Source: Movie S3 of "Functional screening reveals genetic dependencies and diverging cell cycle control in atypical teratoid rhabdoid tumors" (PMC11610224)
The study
The authors use genome-wide CRISPR screens and drug tests in human ATRT cell lines, a paediatric brain tumour, to look for genes and compounds that affect growth and the cell cycle. One gene followed up is AMBRA1, a substrate receptor of a cullin-RING ubiquitin ligase.

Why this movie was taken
It belongs to a set of four comparing two AMBRA1-knockout ATRT lines (BT12 and CHLA06) with and without 200 nM LY3295668, an inhibitor of the mitotic kinase Aurora A. This one shows CHLA06 cells with AMBRA1 knocked out by CRISPR (sgAMBRA1), given only the solvent DMSO. Live phase-contrast imaging according to the methods, 20x objective, single panel, no fluorescent marker. The methods state one image every 20 min for 60 h, which fits the 181 frames; no clock is printed. Scale bar 38 µm.

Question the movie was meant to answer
How long do these cells spend in mitosis, timed from rounding up/chromosome condensation to the end of cell division, when no inhibitor is present?

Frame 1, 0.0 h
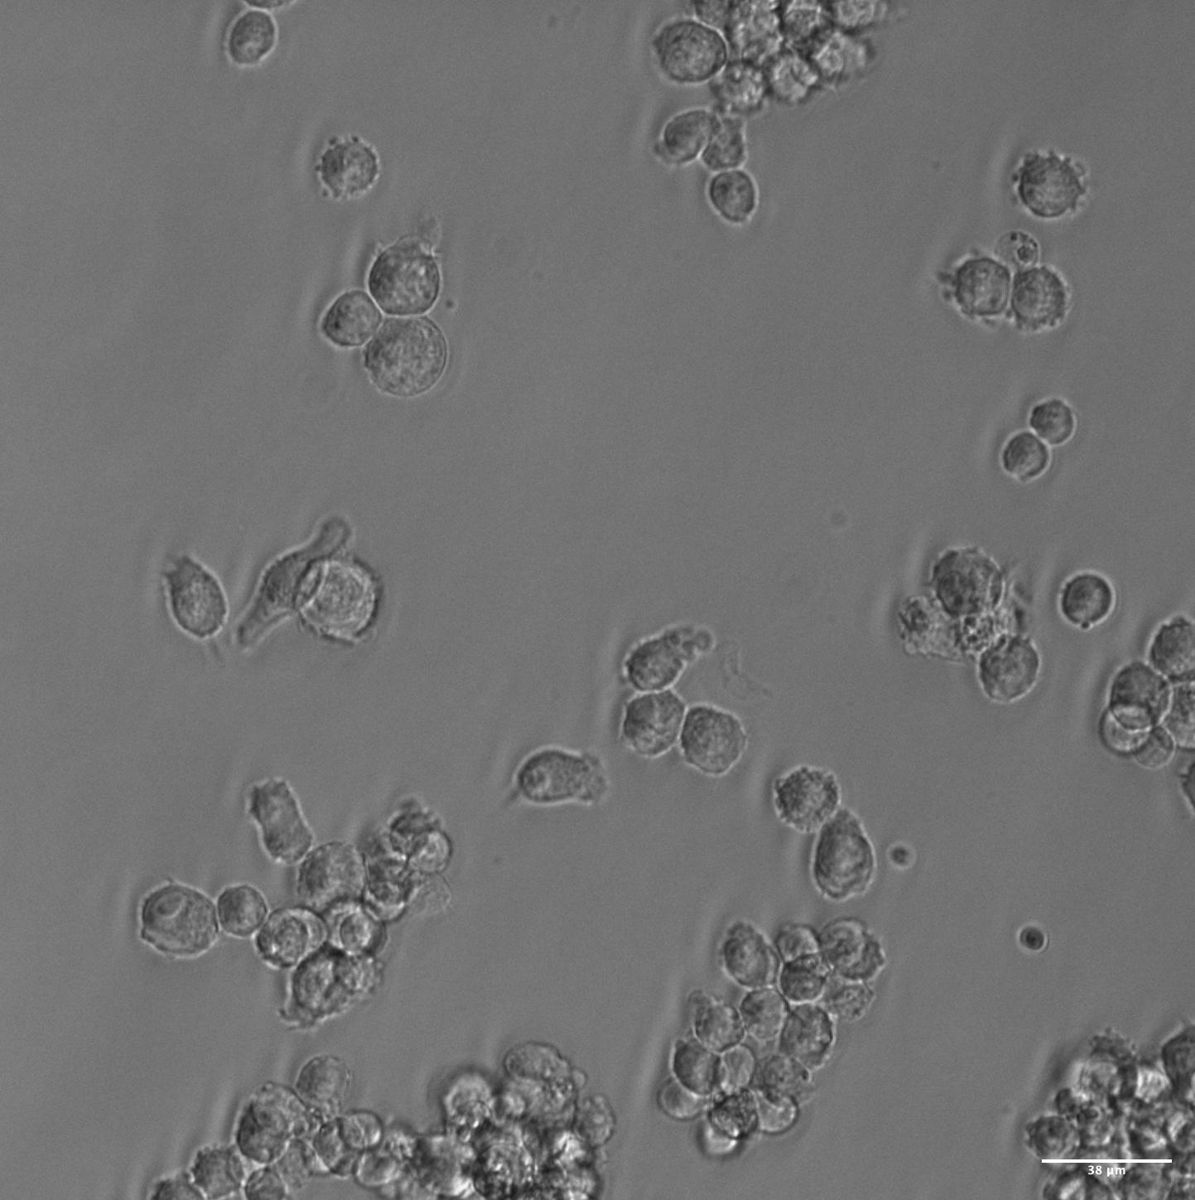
These are CHLA06 rhabdoid tumour cells, which in this culture sit as loosely attached single cells and clumps. ATRT typically lacks SMARCB1, a chromatin-remodelling subunit, and that loss weakens the restraints on proliferation. In other cells, AMBRA1 guides the CRL4 ubiquitin ligase to D-type cyclins for destruction. Without it cyclin D accumulates, CDK4/6 keeps RB phosphorylated and cells enter S phase more readily, often with replication stress. Aurora A acts later, maturing centrosomes and building the bipolar spindle that must satisfy the checkpoint before anaphase. With only DMSO present, Aurora A should be working, so this movie gives the knockout's baseline mitotic duration.

The population is unsynchronised and looks mostly viable. Most cells are already round, many with small surface protrusions or blebs, while a few are elongated and polarised, suggesting weak attachment and some motility. Rounding alone will therefore be a poor sign of mitotic entry here; a condensed chromosome plate followed by furrowing will be firmer evidence, and I see no unmistakable plate yet. Diameters run from about 13 to 24 µm, probably reflecting differences in cycle stage and perhaps ploidy. One small touching pair could be recent daughters, but a single frame cannot show that. A few shrunken or granular bodies are probably dead cells.

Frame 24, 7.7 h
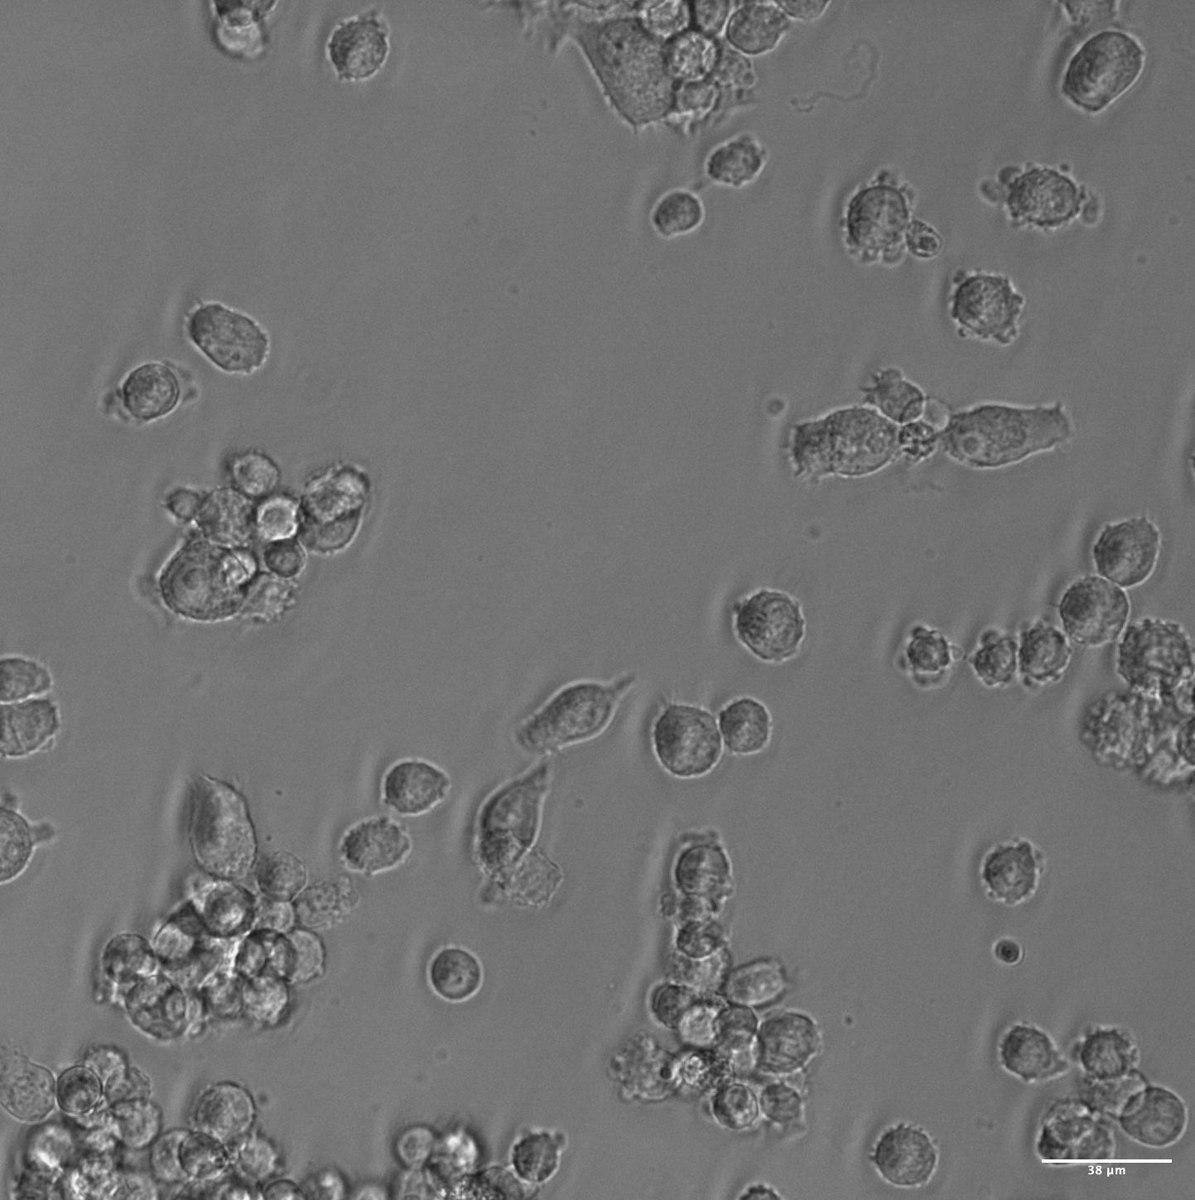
Two knockout cells divide in these first hours, both quickly. Beside the right-hand clump, a cell about 19 µm across loses its ragged edge between 2.0 and 2.3 h, stays smooth and round to 3.0 h and is two touching cells of about 13-15 µm by 3.3 h, so mitosis took roughly 40-80 minutes if loss of the ragged edge marks entry. Below the uppermost clump, a cell still tailed at 5.3 h is smooth and round at 6.0 h and two cells of about 13 µm by 6.3 h, taking at most about an hour. No plate is resolved, but each pair has roughly its parent's volume. By contrast, a smooth cell about 15 µm across stays round for at least 5 h undivided, so rounding alone cannot time mitosis.

A large oval cell near the centre, about 33 by 21 µm, shows two nucleus-like outlines from 1.0 to 2.0 h, perhaps because an earlier cytokinesis failed.

Elsewhere, adhesion and motility dominate. A cell at the edge of the uppermost clump flattens into a broad sheet, probably through integrin contacts and actin-driven protrusion, while a polarised cell near the centre stays in interphase. Two similar cells come to lie side by side at 7.7 h by arrival, not division. Pale granular remains suggest ongoing death, cause unknown.

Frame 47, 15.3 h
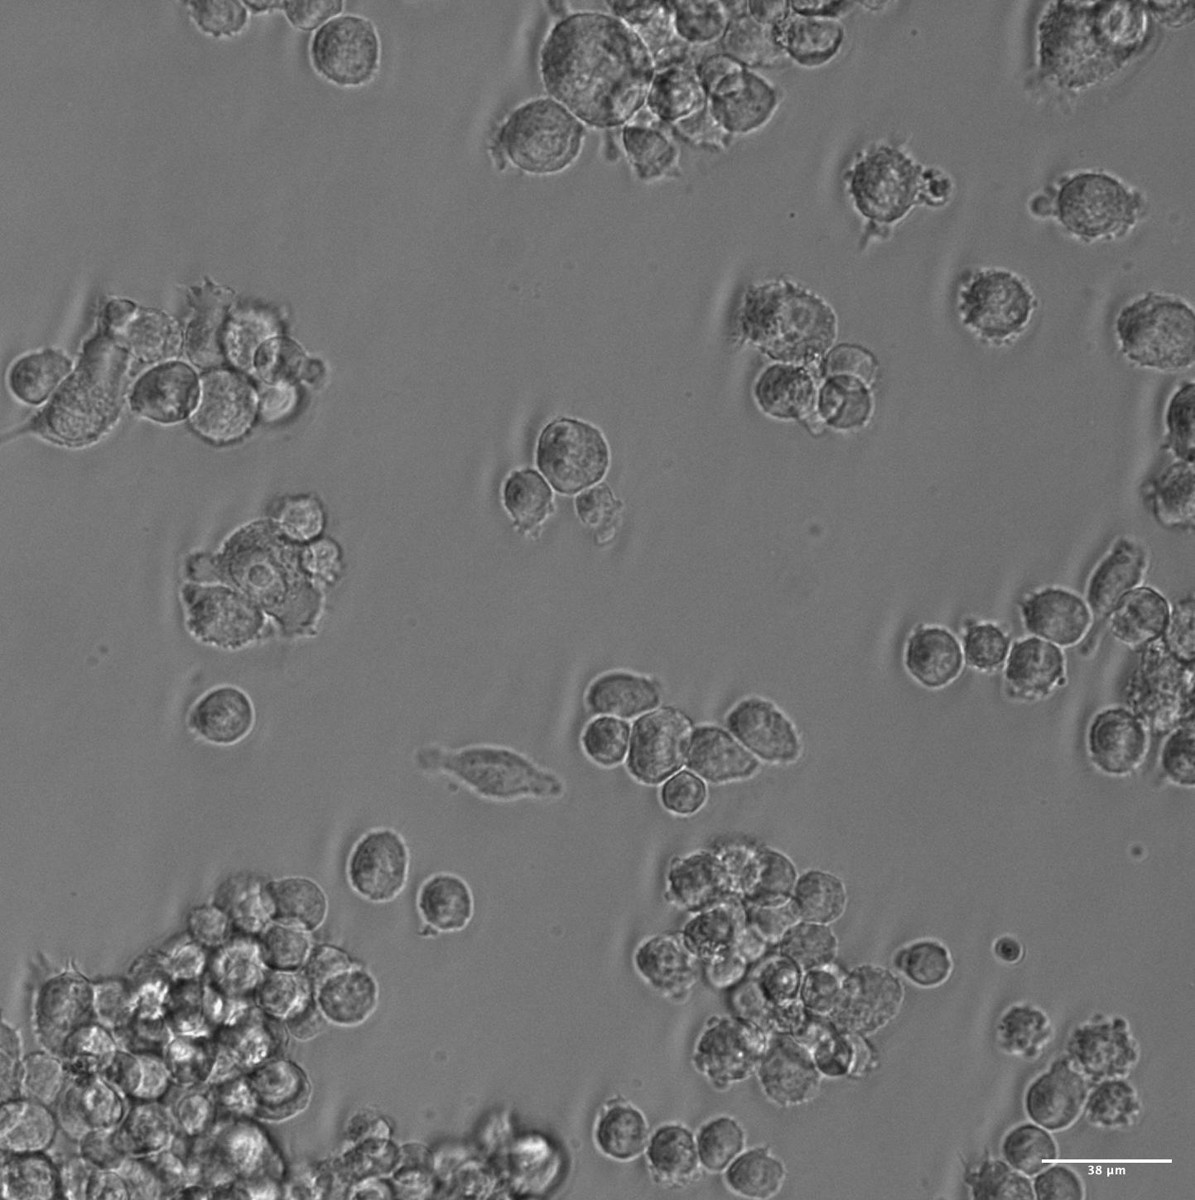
Two more cells divide early in this interval, from one attached pair near the centre. The smaller, about 15 µm across and still single at 8.0 h, is two blebbing cells of about 11 µm by 8.3 h. Its larger partner, about 21 µm across, has a spiky edge at 7.7 h, is smooth and single at 9.3 h, and is replaced by 9.7 h by two touching cells of about 16 µm that together match its volume. Entry is not seen clearly in either, so the larger gives only an upper limit of about 2 h.

Afterwards, cell-cell attachment overtakes attachment to the dish. Loose cells and small groups gather into larger clusters, and in the central one neighbours flatten along straight borders, probably through cadherin-type contacts. The lower clumps merge, and a group of four cells drifts in from the field edge by 9.3 h, so crowding cannot be read as proliferation.

The broad sheet-like cell in the uppermost clump stays spread until about 12.7 h, rounds by 14.0 h and is still single at about 33 µm at 15.3 h, so lost adhesion fits better than mitosis. At 9.0 h a round cell at the edge of the lower clump shows what looks like a nucleus with a nucleolus, arguing that rounding also happens in interphase. The isolated smooth cell remains undivided until at least 11.3 h.

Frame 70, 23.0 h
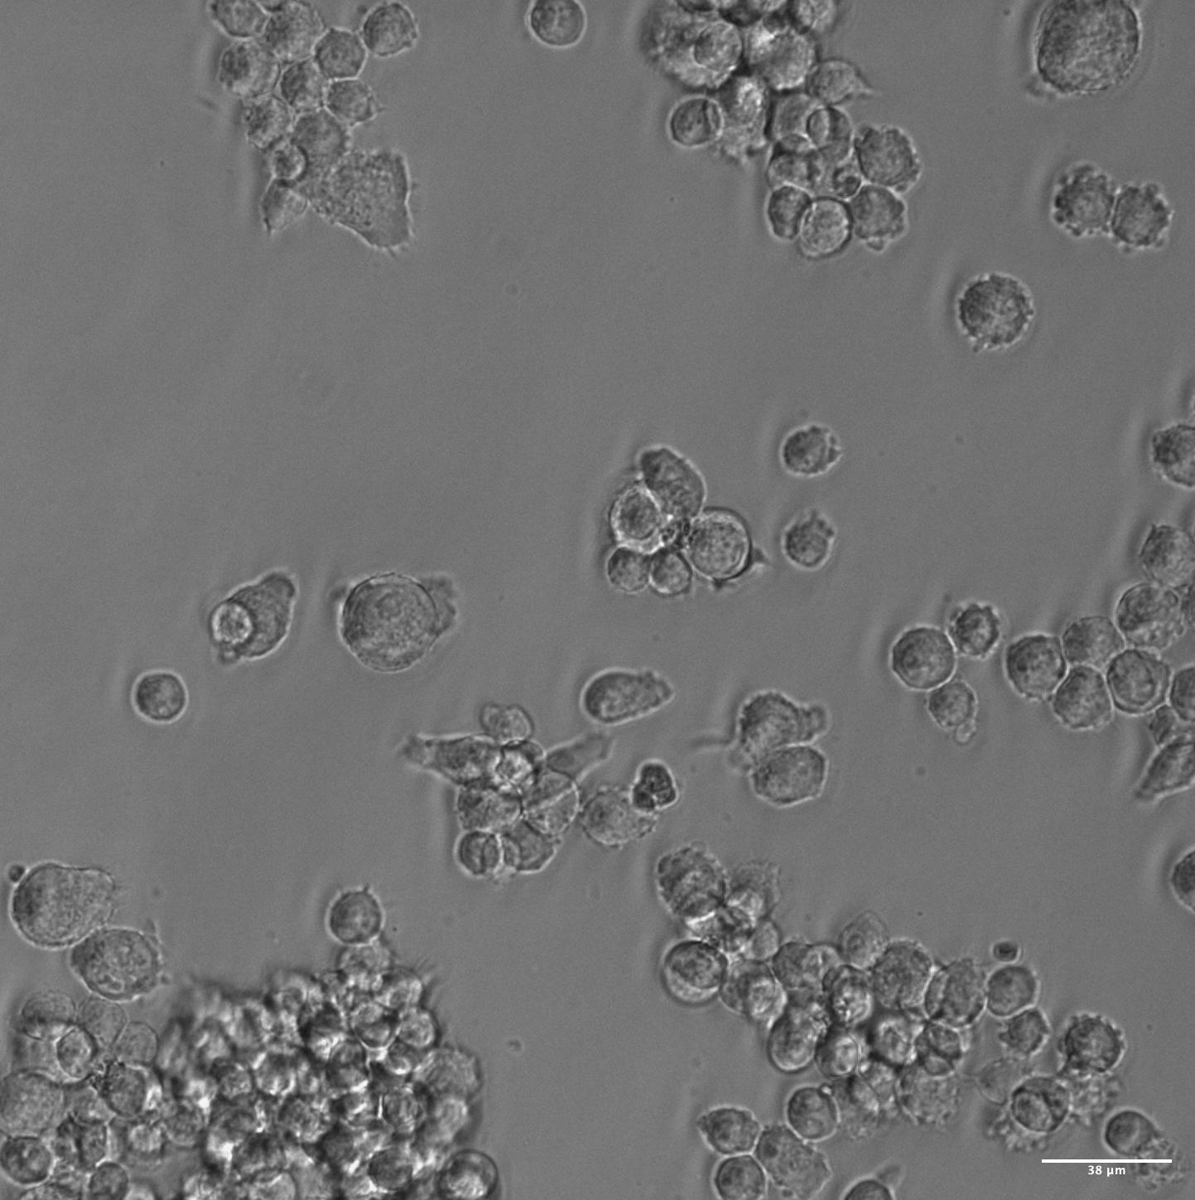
Cell division is convincing here in three knockout cells. The isolated smooth cell below the left-hand clump is oval at 16.0 h, smooth, round and about 17 µm across at 16.3-16.7 h, and two touching cells of about 12-14 µm by 17.0 h. If rounding marks entry, mitosis took roughly 20-60 minutes. A second lone round cell higher up divides in the same 16.7-17.0 h window, its new daughters blebbing. At the far right, a stationary cell that had kept a blebbed surface throughout becomes smooth, round and about 22 µm across from 21.0 h, and is two strongly blebbing cells by 22.0 h, giving roughly 40-80 minutes. In other cells, anaphase relaxes the polar cortex and releases pressure as blebs [PMC8065111], which may explain why blebs return at the split. No plate is resolved.

The first pair stays together until 20.3 h, then separates. One partner ends up against or over the polarised neighbour; engulfment is possible but unproven.

A cell about 28 µm across keeps a nucleolus-like body from 16.7 to 20.3 h, so it is probably a large interphase cell. Another large round cell flattens after 18.0 h, showing reversible adhesion. The lower-left aggregate compacts into a multilayered mound, and a dark, lobed body near the centre is probably an apoptotic cell.

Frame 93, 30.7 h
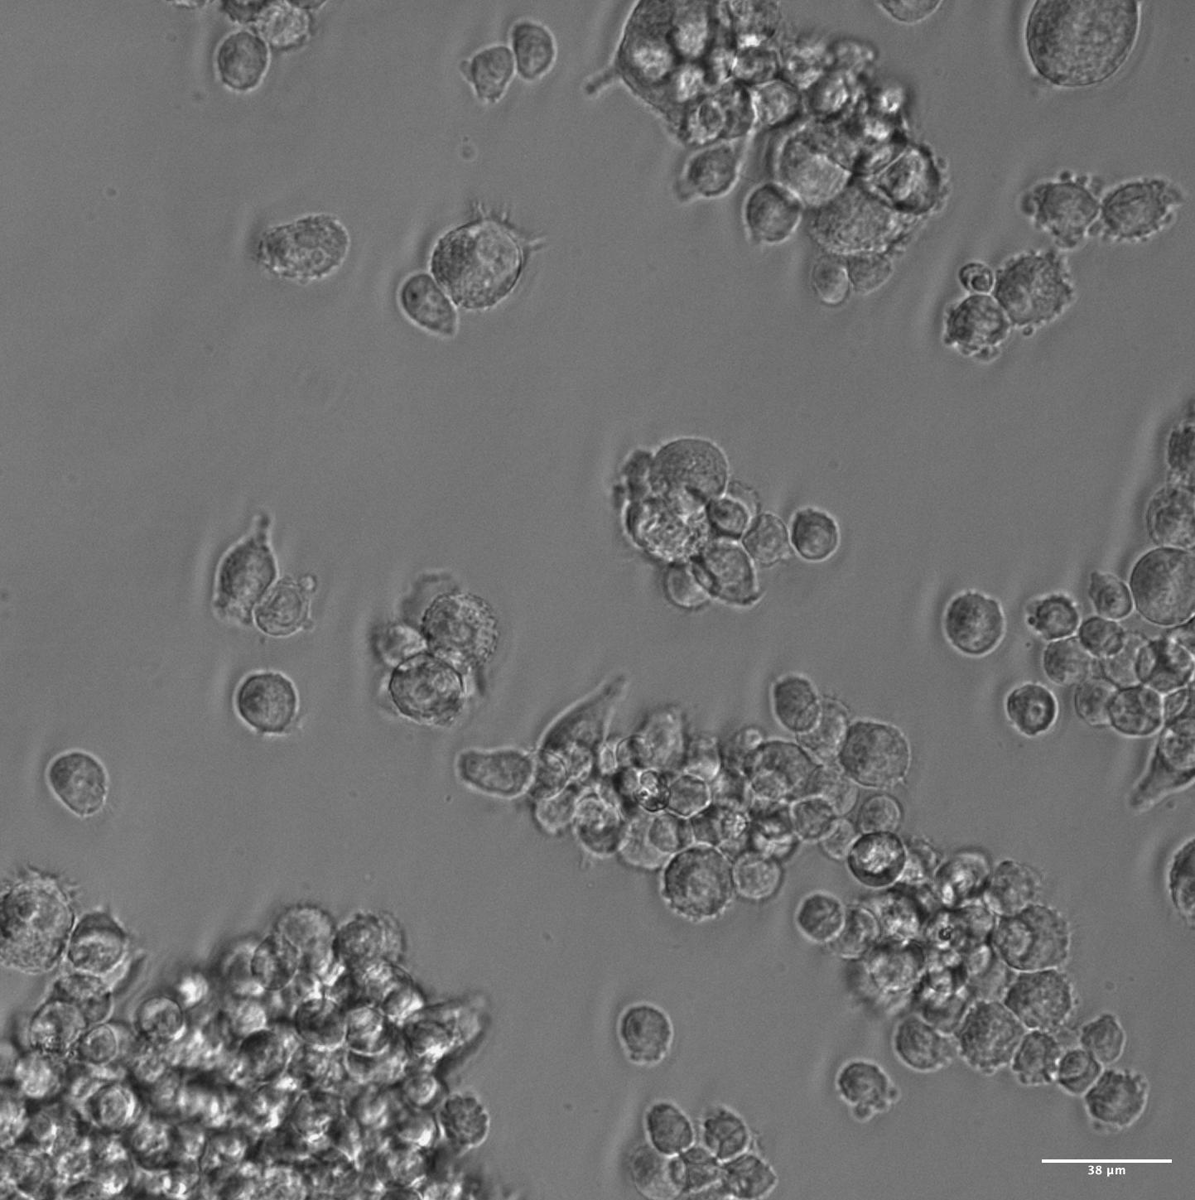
Two neighbouring large knockout cells enter mitosis at about the same time and both divide. The very large cell just right of the polarised one, followed with its nucleolus since 16.7 h, still shows a nuclear outline at 24.7 h. By 25.3 h that outline is gone and the cell is smooth, round and about 32 µm across, as expected after nuclear envelope breakdown. It is single at 26.0 h and two blebbing cells of about 24-25 µm by 26.3 h, so mitosis took roughly 40-80 minutes. The polarised cell also shows a nucleus at 24.7 h, becomes smooth and round at about 22 µm at 25.3-25.7 h, is ruffled at 26.0 h and is two cells by 26.3 h. Even the larger cell, which is probably polyploid, therefore splits in two without long arrest. Both its daughters show nuclei by 29.3 h, back in interphase.

The small cell lying over the polarised neighbour slides off between 23.3 and 24.0 h and rejoins its sister, so overlap explains it.

By contrast, the sheet-like cell of the upper-left clump detaches, rounds by 25.7 h and stays single through 30.7 h, with a nucleus-like outline from about 27.3 h. Detachment best explains that rounding. The central and lower-right clumps join into a strand by about 26.7 h, then compact into two mounds, so local crowding partly reflects remodelling.

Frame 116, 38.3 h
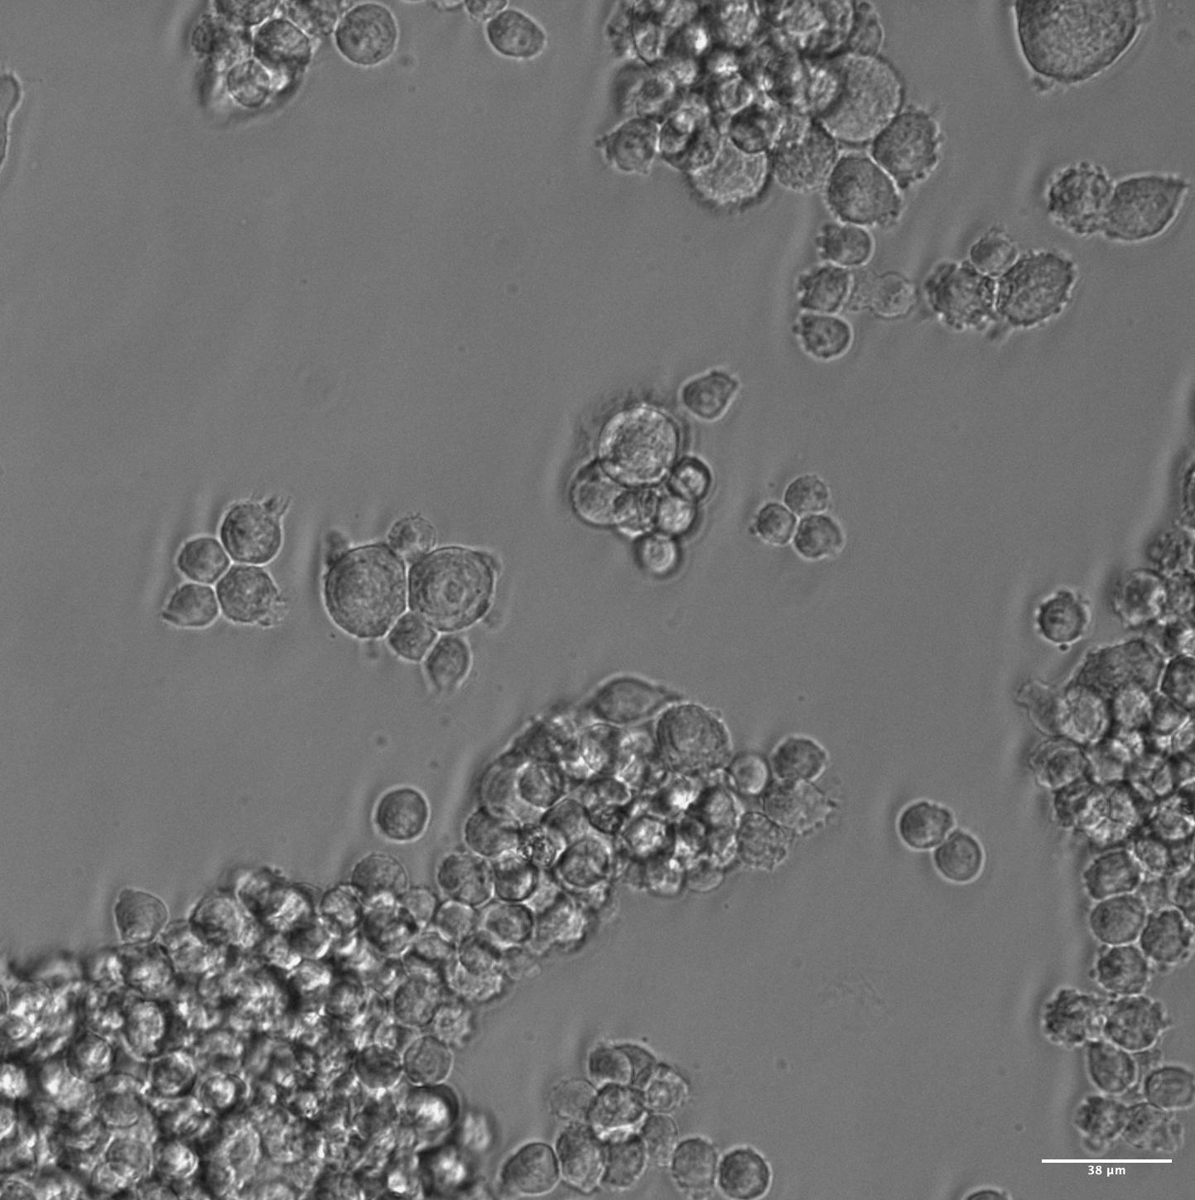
Two knockout cells complete timed bipolar divisions here. The lone cell above the lower-left mound keeps small protrusions until 35.3 h, is smooth, round and nearly 18 µm across at 36.0-36.3 h, and is two blebbing cells of about 13 µm by 36.7 h, together near its volume. If rounding marks entry, mitosis lasted roughly 20-80 minutes. A dark bar crosses its middle at 36.3 h and could be a metaphase plate, though it is too faint to be sure.

Beside the central clump, a cell still ragged at 36.7 h rounds up smoothly by 37.0 h, to about 16 µm at 37.3 h. A neighbour from the clump is touching it then, and by 37.7 h three cells lie in a row. Two daughters plus that neighbour explain the trio, so a three-way division need not be invoked, and this mitosis took roughly 20-60 minutes. Neither cell shows a prolonged arrest, as expected with Aurora A uninhibited.

The large daughters from 26.3 h spread, then round again with nuclei visible, so they appear to be in interphase. The lower-left mound and central clump fuse by about 37.0 h through cell-cell adhesion.

